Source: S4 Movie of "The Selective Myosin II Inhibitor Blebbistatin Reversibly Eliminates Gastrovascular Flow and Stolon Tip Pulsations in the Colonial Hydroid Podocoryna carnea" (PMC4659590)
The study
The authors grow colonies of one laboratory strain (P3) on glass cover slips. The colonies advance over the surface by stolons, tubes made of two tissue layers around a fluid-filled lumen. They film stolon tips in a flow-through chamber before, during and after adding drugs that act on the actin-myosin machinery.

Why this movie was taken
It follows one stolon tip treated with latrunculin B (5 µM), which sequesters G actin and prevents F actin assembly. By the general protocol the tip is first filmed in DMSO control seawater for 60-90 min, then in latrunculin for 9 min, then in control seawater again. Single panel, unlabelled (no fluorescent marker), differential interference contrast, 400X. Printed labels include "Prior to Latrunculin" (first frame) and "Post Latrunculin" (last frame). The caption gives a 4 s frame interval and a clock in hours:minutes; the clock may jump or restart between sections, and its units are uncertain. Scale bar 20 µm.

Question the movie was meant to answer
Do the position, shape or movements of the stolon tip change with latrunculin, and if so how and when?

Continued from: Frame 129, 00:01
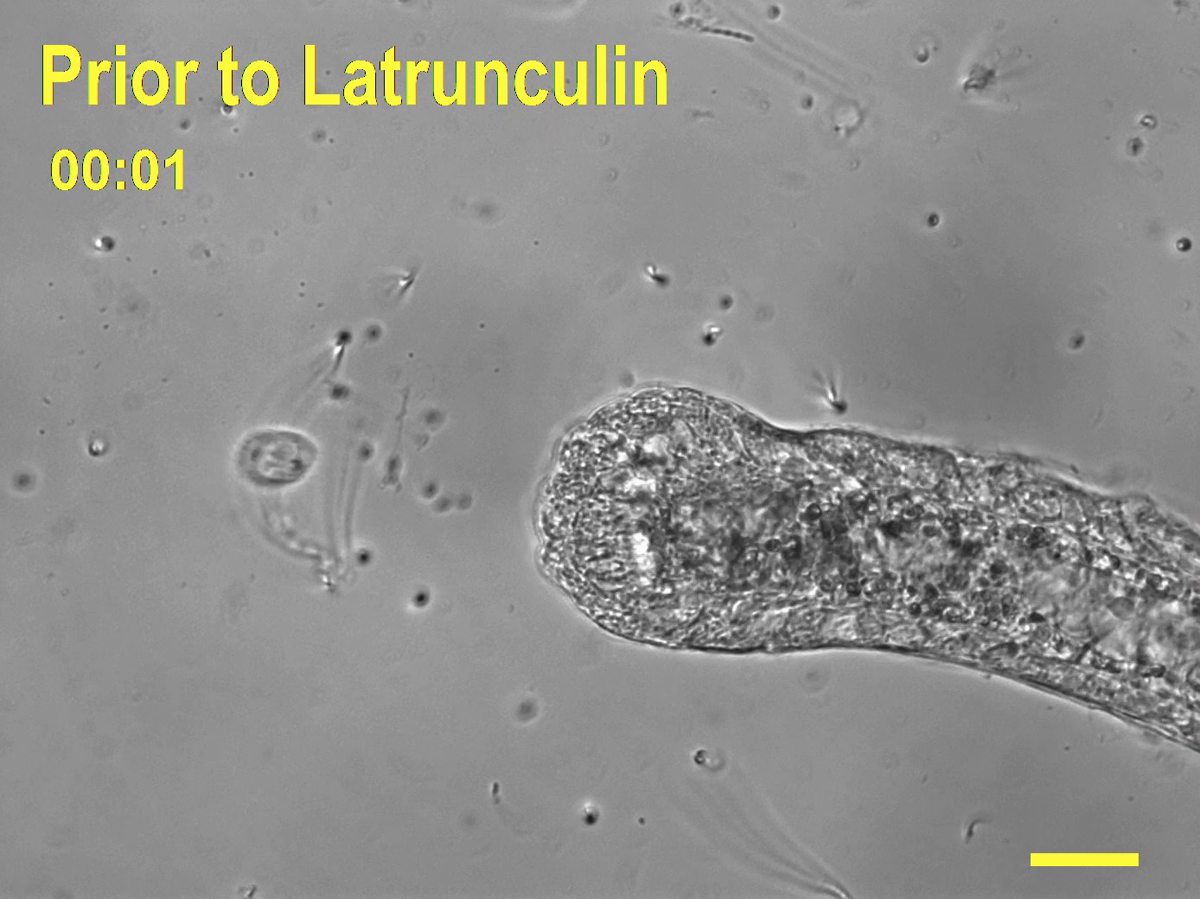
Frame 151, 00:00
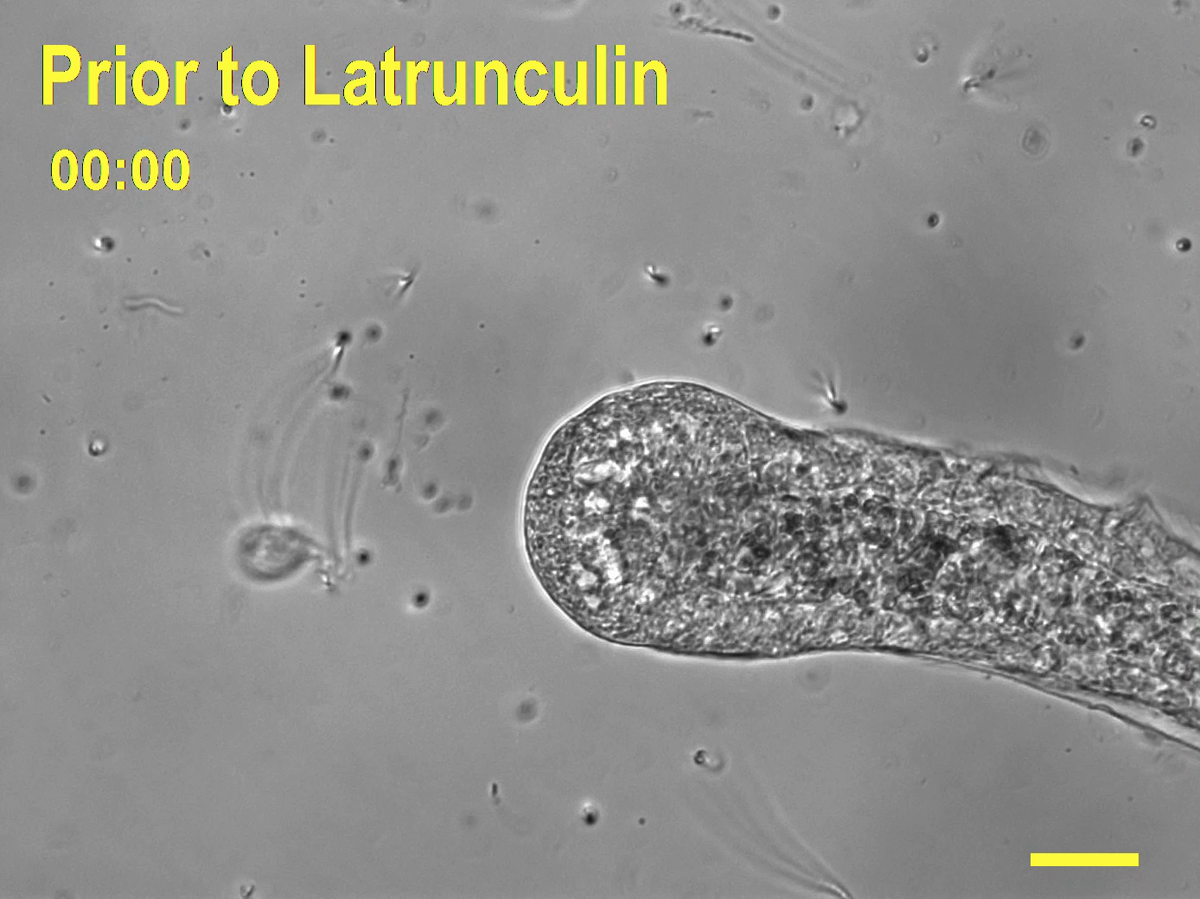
The untreated tip re-extends with its shaft lumen open, repeating the order of the last cycle. After holding in its retracted state, the apex advances about 5 µm, nearly all of it within some 25 s (nominal interval), and the dome widens slightly. Its scalloped edge becomes smooth, while the lumen near the tip widens into a channel ending about 50 µm behind the apex, with granule-laden cells lining both walls. Incoming fluid could be stretching the tip, as could relaxation of the tissue that had shortened it. The lumen opened in the older shaft well before this, so opening there does not by itself push the apex forward.

The lumen then narrows and closes over some 30 s, again when the tip is extended. The apex slips back only about 1.5 µm and the dome stays broad and smooth. Closure therefore does not pull the tip back at once; the fast recoils came while the shaft was open. In the older shaft, the tissue draws inward from the thin outer line, probably perisarc, but stays tethered at a point, so the shaft wall itself contracts or deflates somewhat as the lumen shuts. The countdown is now at zero, completing the control baseline.

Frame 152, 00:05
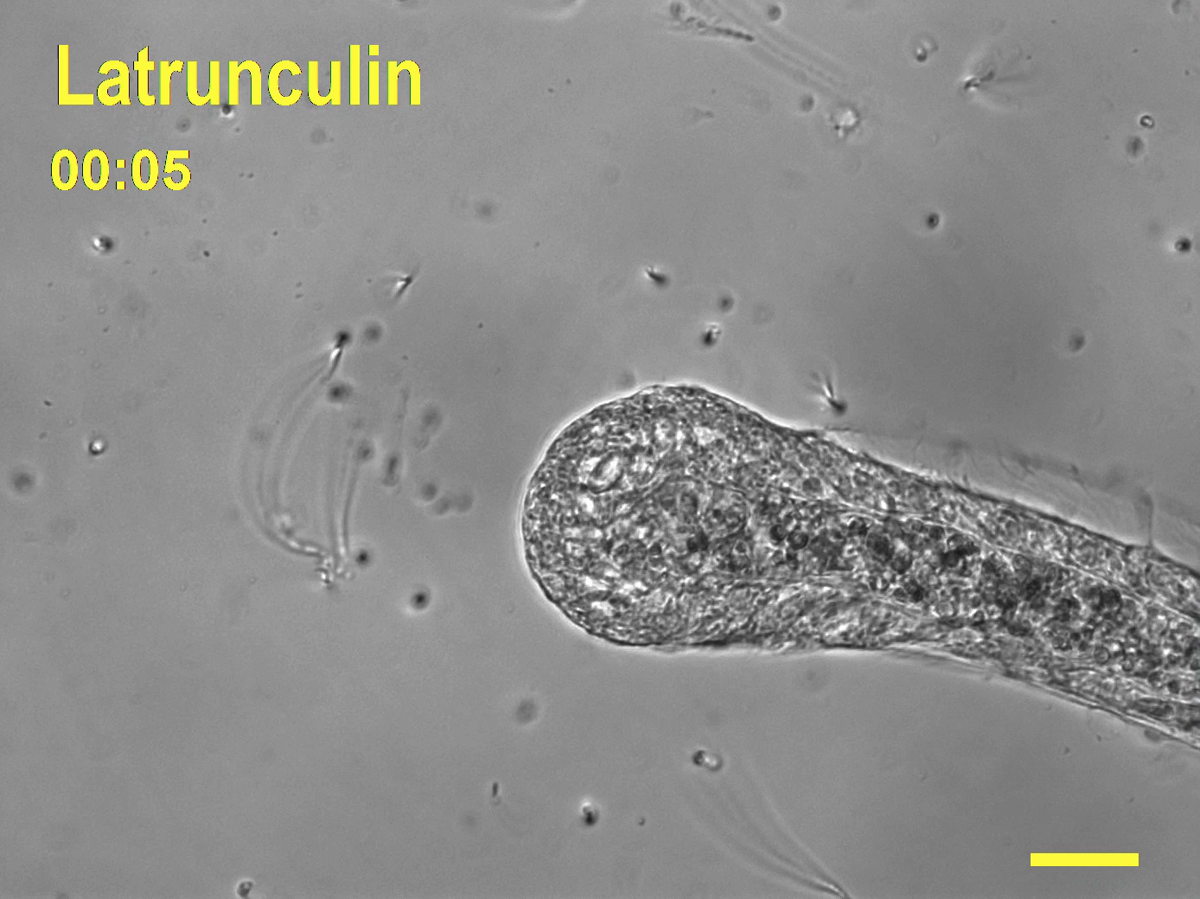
With latrunculin present, the shaft has pulled away from its probable perisarc while the apex has held its ground. The apex lies within about 0.5 µm of its last control position, and the dome has narrowed only from about 50 to 48 µm, both within normal swings. Two time points cannot show whether the tip kept pulsing in between.

Along one side, the ectoderm now stands up to about 8 µm inside the outer line, from the neck back to the old tether. Thin strands cross the gap, and the shaft has narrowed from about 36 to 30 µm. The control detachment was smaller and confined to older shaft, so this is an extension of it. Losing F actin may weaken the ectoderm's hold on the perisarc, letting residual tension or lower lumen pressure draw the wall in; the straight edge suggests tension.

Granule-laden, probably endodermal, cells still pack the core, and a sharp line, probably mesoglea, separates them from ectoderm. The two layers therefore remain organised, though focus may help reveal that boundary. The apical edge is again finely rough, as in control retractions.

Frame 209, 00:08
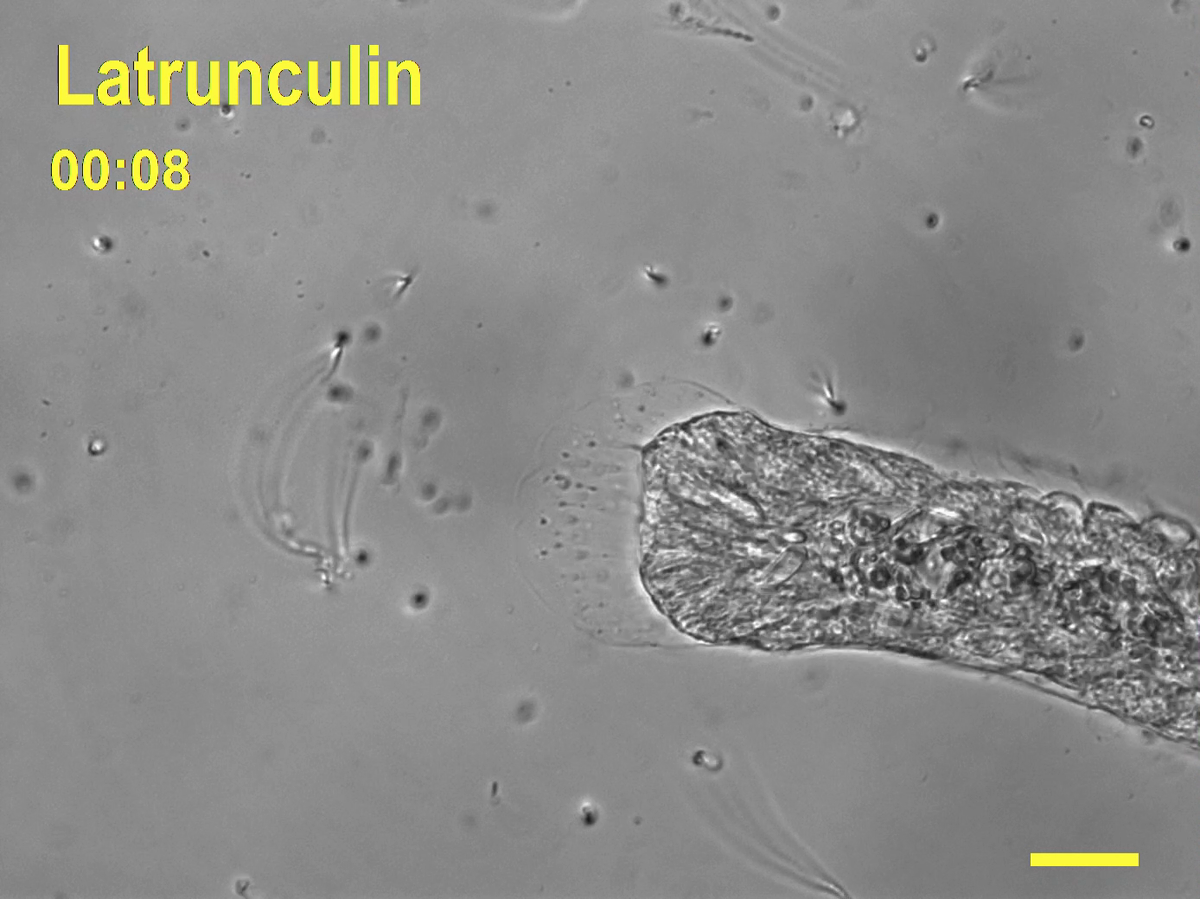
With latrunculin present, the tip collapses backward and leaves its casing behind, and the pull starts behind the apex. The granule-laden, probably endodermal, core and the inner tissue of the shaft slide back first, by about 17 µm in the first 95 s or so (nominal interval), when the apex has retreated only about 7 µm. The cells between them are drawn out into long, radial streaks. The apex then follows, speeding up from about 3 to 8 µm per minute, until it has withdrawn about 22 µm and the core about 30 µm. Control swings were about 8 µm, and no re-extension interrupts this one, so the pulsation cycle appears overridden. No lumen opens.

The dome flattens into a blunt face about 44 µm wide. A thin outline, probably young perisarc or secreted matrix, still marks the old apex, with specks and short strands in the gap that may be remnants of torn attachments. Muscle fibres of the gastrodermis run along this species' stolons to the tip, and the tip ectoderm carries a separate apical F-actin lattice (PMC3743812). Surviving tension in the inner layer could therefore pull the tube back once actin-based apical grip weakens; lost lumen pressure could add to this. The tissue stays cohesive, which argues against simple lysis.

As the tube shortens, the shaft thickens and its ectoderm bulges in rounded lobes, refilling much of the earlier gap, which was therefore not a lasting detachment.

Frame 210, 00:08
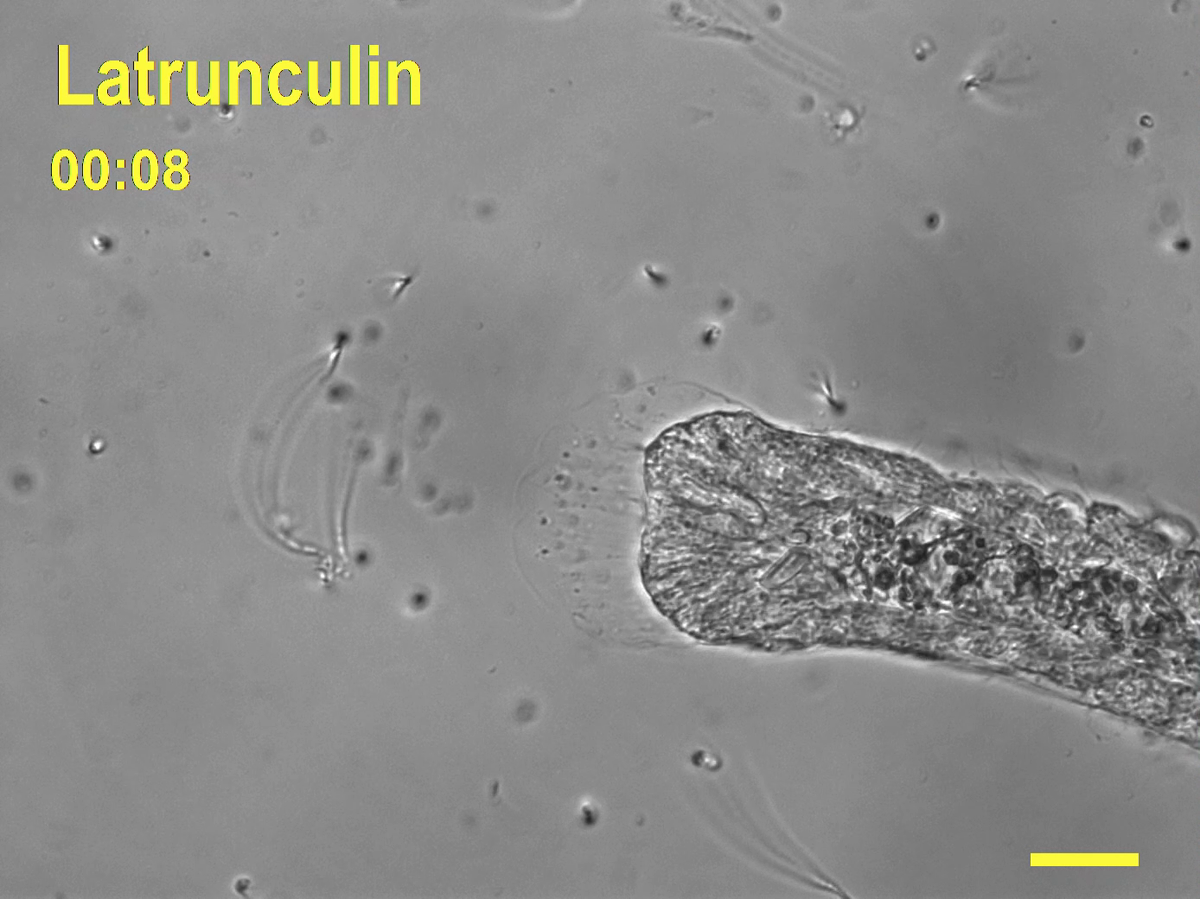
The latrunculin-treated tip is caught mid-collapse. Only one frame interval, about 4 s, has passed, and the apical face has moved back by at most about 0.5 µm. That is what the preceding withdrawal of 7-8 µm per minute would give, so this small step does not show that the collapse is ending. The core behind the face also continues to slide back slightly. The face is still about 44 µm wide and roughly 23 µm behind the outline of its old apex. Fine strands still cross the gap, so the tip probably keeps a few attachments to its former casing, or drags matrix from it, rather than having come away cleanly.

The granule-laden, probably endodermal, cells look slightly different in the core, but a focal shift explains most of this and probably also the softer ectodermal lobes along the shaft. The lumen does not visibly reopen, so nothing suggests that refilling is about to push the tip forward. The cells remain joined in an organised tube, which again argues against lysis.

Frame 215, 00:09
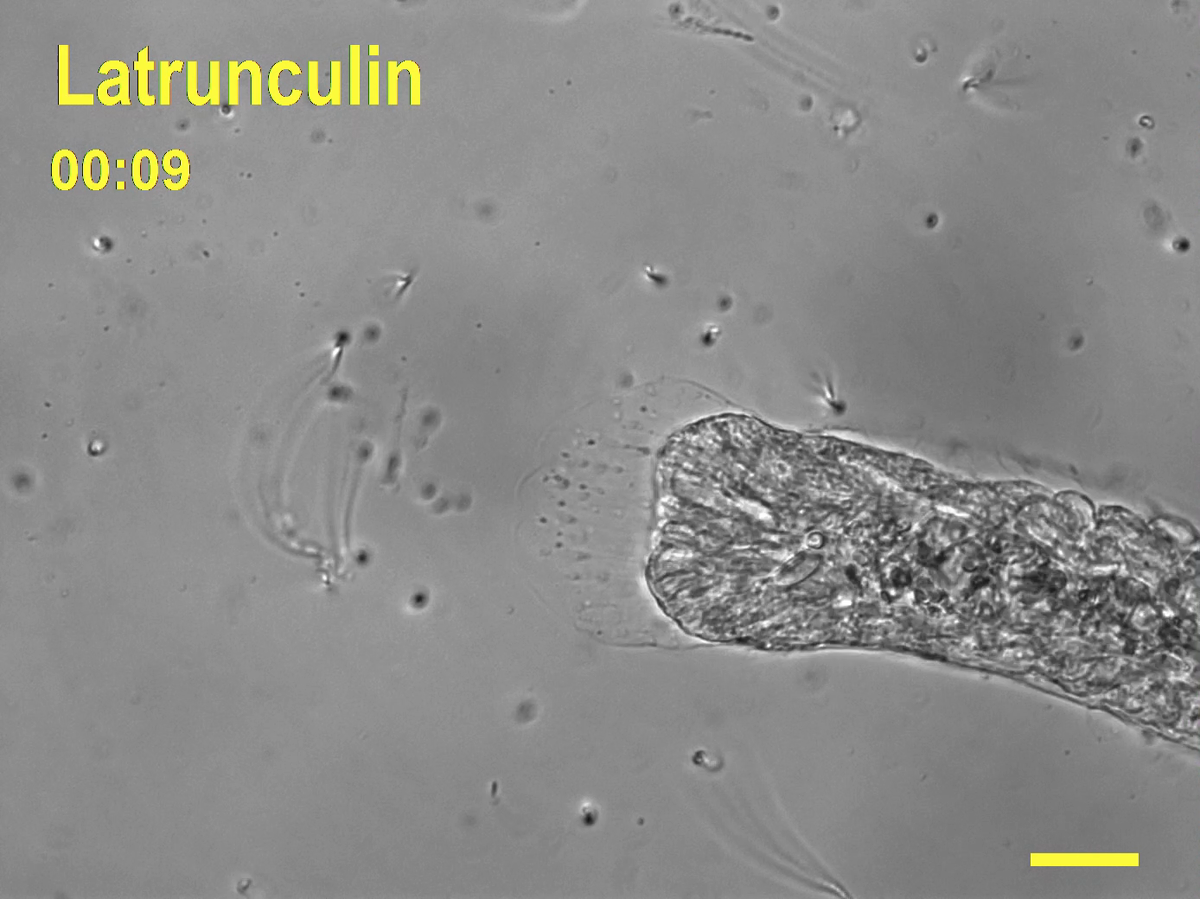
The latrunculin-treated tip is still withdrawing, but its face has begun to slow. It moves back another 1.5 µm or so over roughly 20 s (nominal interval), about 4 µm per minute against 7-8 before, and somewhat more on one side than the other, so it now has a shallow step. It lies about 24-26 µm behind the old apical outline, which stays in place with its specks.

An elongated capsule within the tip, possibly a nematocyst, shifts back by a similar distance, suggesting that the tissue is pulled back as a body rather than only flattening at its face. Residual tension behind the apex, poorly opposed by weakened apical actin, would explain this. The slowing could mean that this tension is running down or that the bunched tissue resists further shortening; uneven remaining attachments could account for the step.

The ectoderm still bulges in rounded lobes along the shaft, consistent with bunching as the tube shortens. The less distinct endodermal granules are probably focal. No lumen reopening or re-extension is seen. The clock reaches the stated 9 min of exposure, but nothing visible marks washout.

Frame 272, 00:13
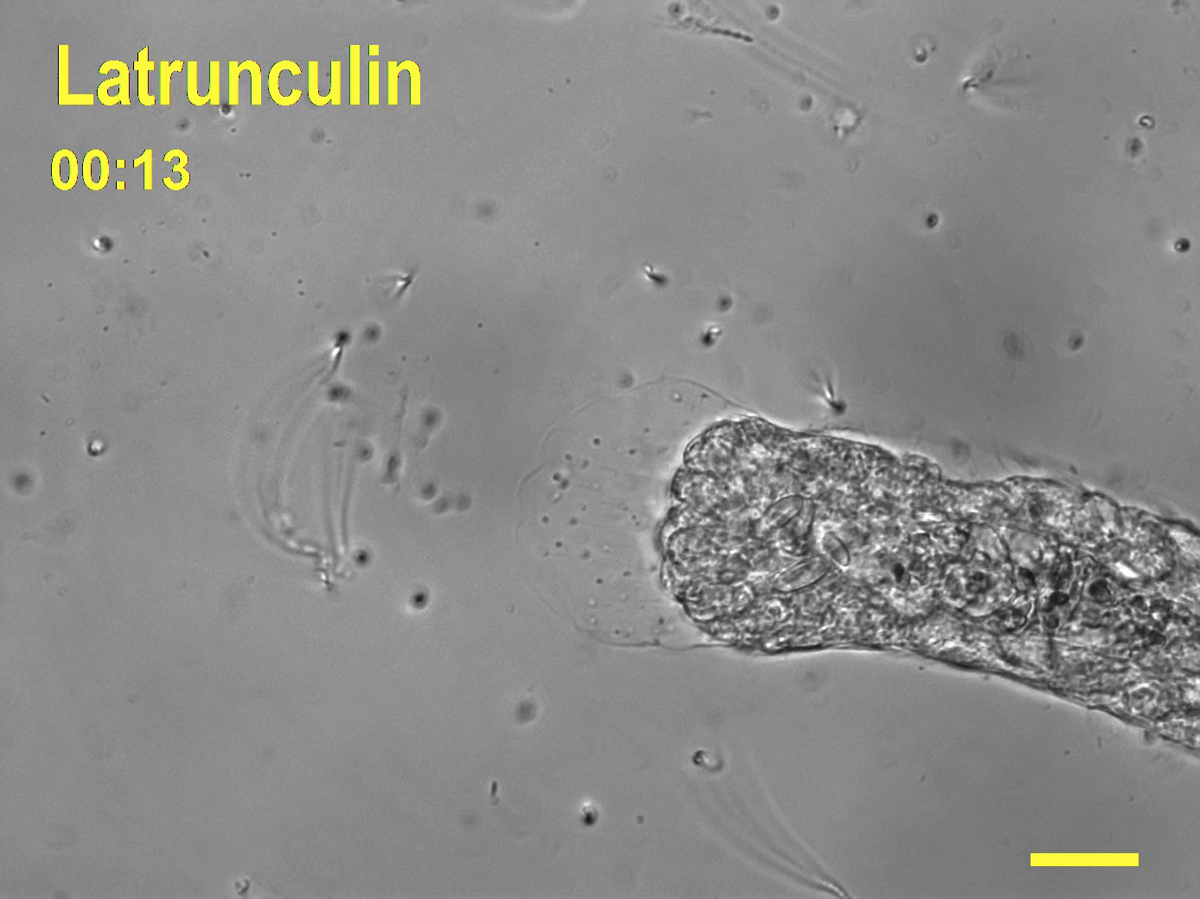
The latrunculin-treated tip comes to rest while its inner tissue makes a last slide backward, and its apical cells then round up. The face retreats another 2-3 µm, nearly all in the first 90-100 s (nominal interval), slowing to a halt. Over the same time the granule-laden, probably endodermal, core and the shaft tissue draw back by up to about 9-10 µm before they too stop. The pull therefore still comes from behind the tip, and the face follows only weakly, perhaps because the bunched ectoderm resists further shortening.

Once the slide has ended, the smooth front breaks into rounded lobes roughly 8-10 µm across and the radial streaks fade, with the lobes bulging forward by about 1 µm. Weakened cortical actin would let stretched cells lose their elongated shape and bulge singly or in small clusters as the tension drops.

Capsules inside the tip, probably nematocysts, tilt: one seen end-on as a ring gradually turns to lie lengthwise, so the surrounding cells are still shifting. Strands in the gap become fainter and the specks less aligned, consistent with tethers releasing. The tip remains about 43 µm wide and cohesive, with no re-extension or clear lumen reopening. The label still reads latrunculin, so drug presence versus early washout is unclear.

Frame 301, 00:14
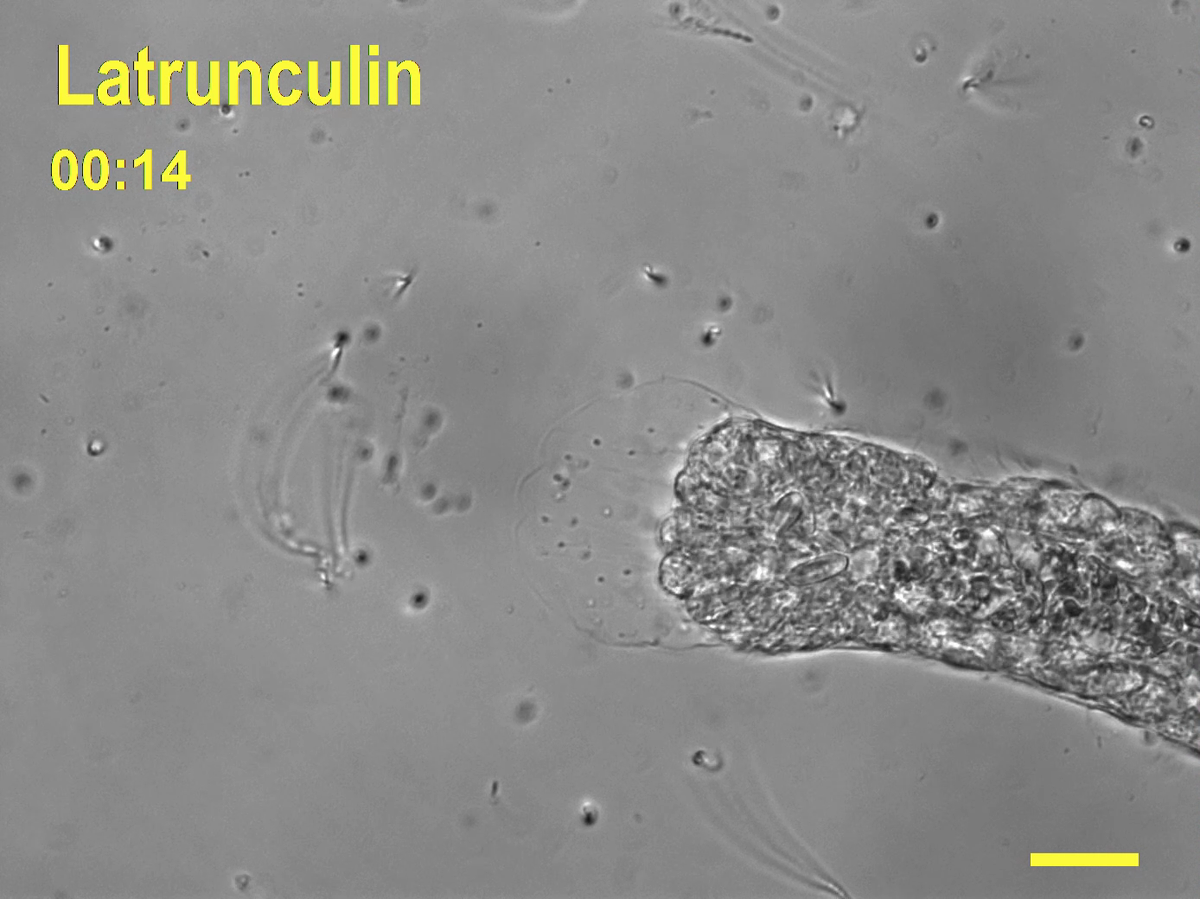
The latrunculin-treated tip has stopped withdrawing, but its tissue is still rearranging in place. Over roughly 2 min (nominal interval) the apical face stays within about 1 µm of its last position, the inner shaft tissue has also come to rest, the tip remains about 44 µm wide, and no re-extension appears. This suggests that the pull behind the collapse is spent or balanced by compressed tissue, while normal pulsing remains absent.

Clefts between the rounded lobes of the face deepen slightly, as expected if cells with weakened cortical actin keep bulging. At the neck, a small ectodermal bleb is gradually absorbed into a smooth shoulder that now ends in a step against the shaft, probably from bunched tissue. The lower capsule, probably a nematocyst, turns toward the tip's long axis and shifts back 2-3 µm, so interior cells still move although the face does not.

A third capsule fades from view, perhaps by tilting again or leaving the focal plane. The granule-laden core shows no clear lumen.

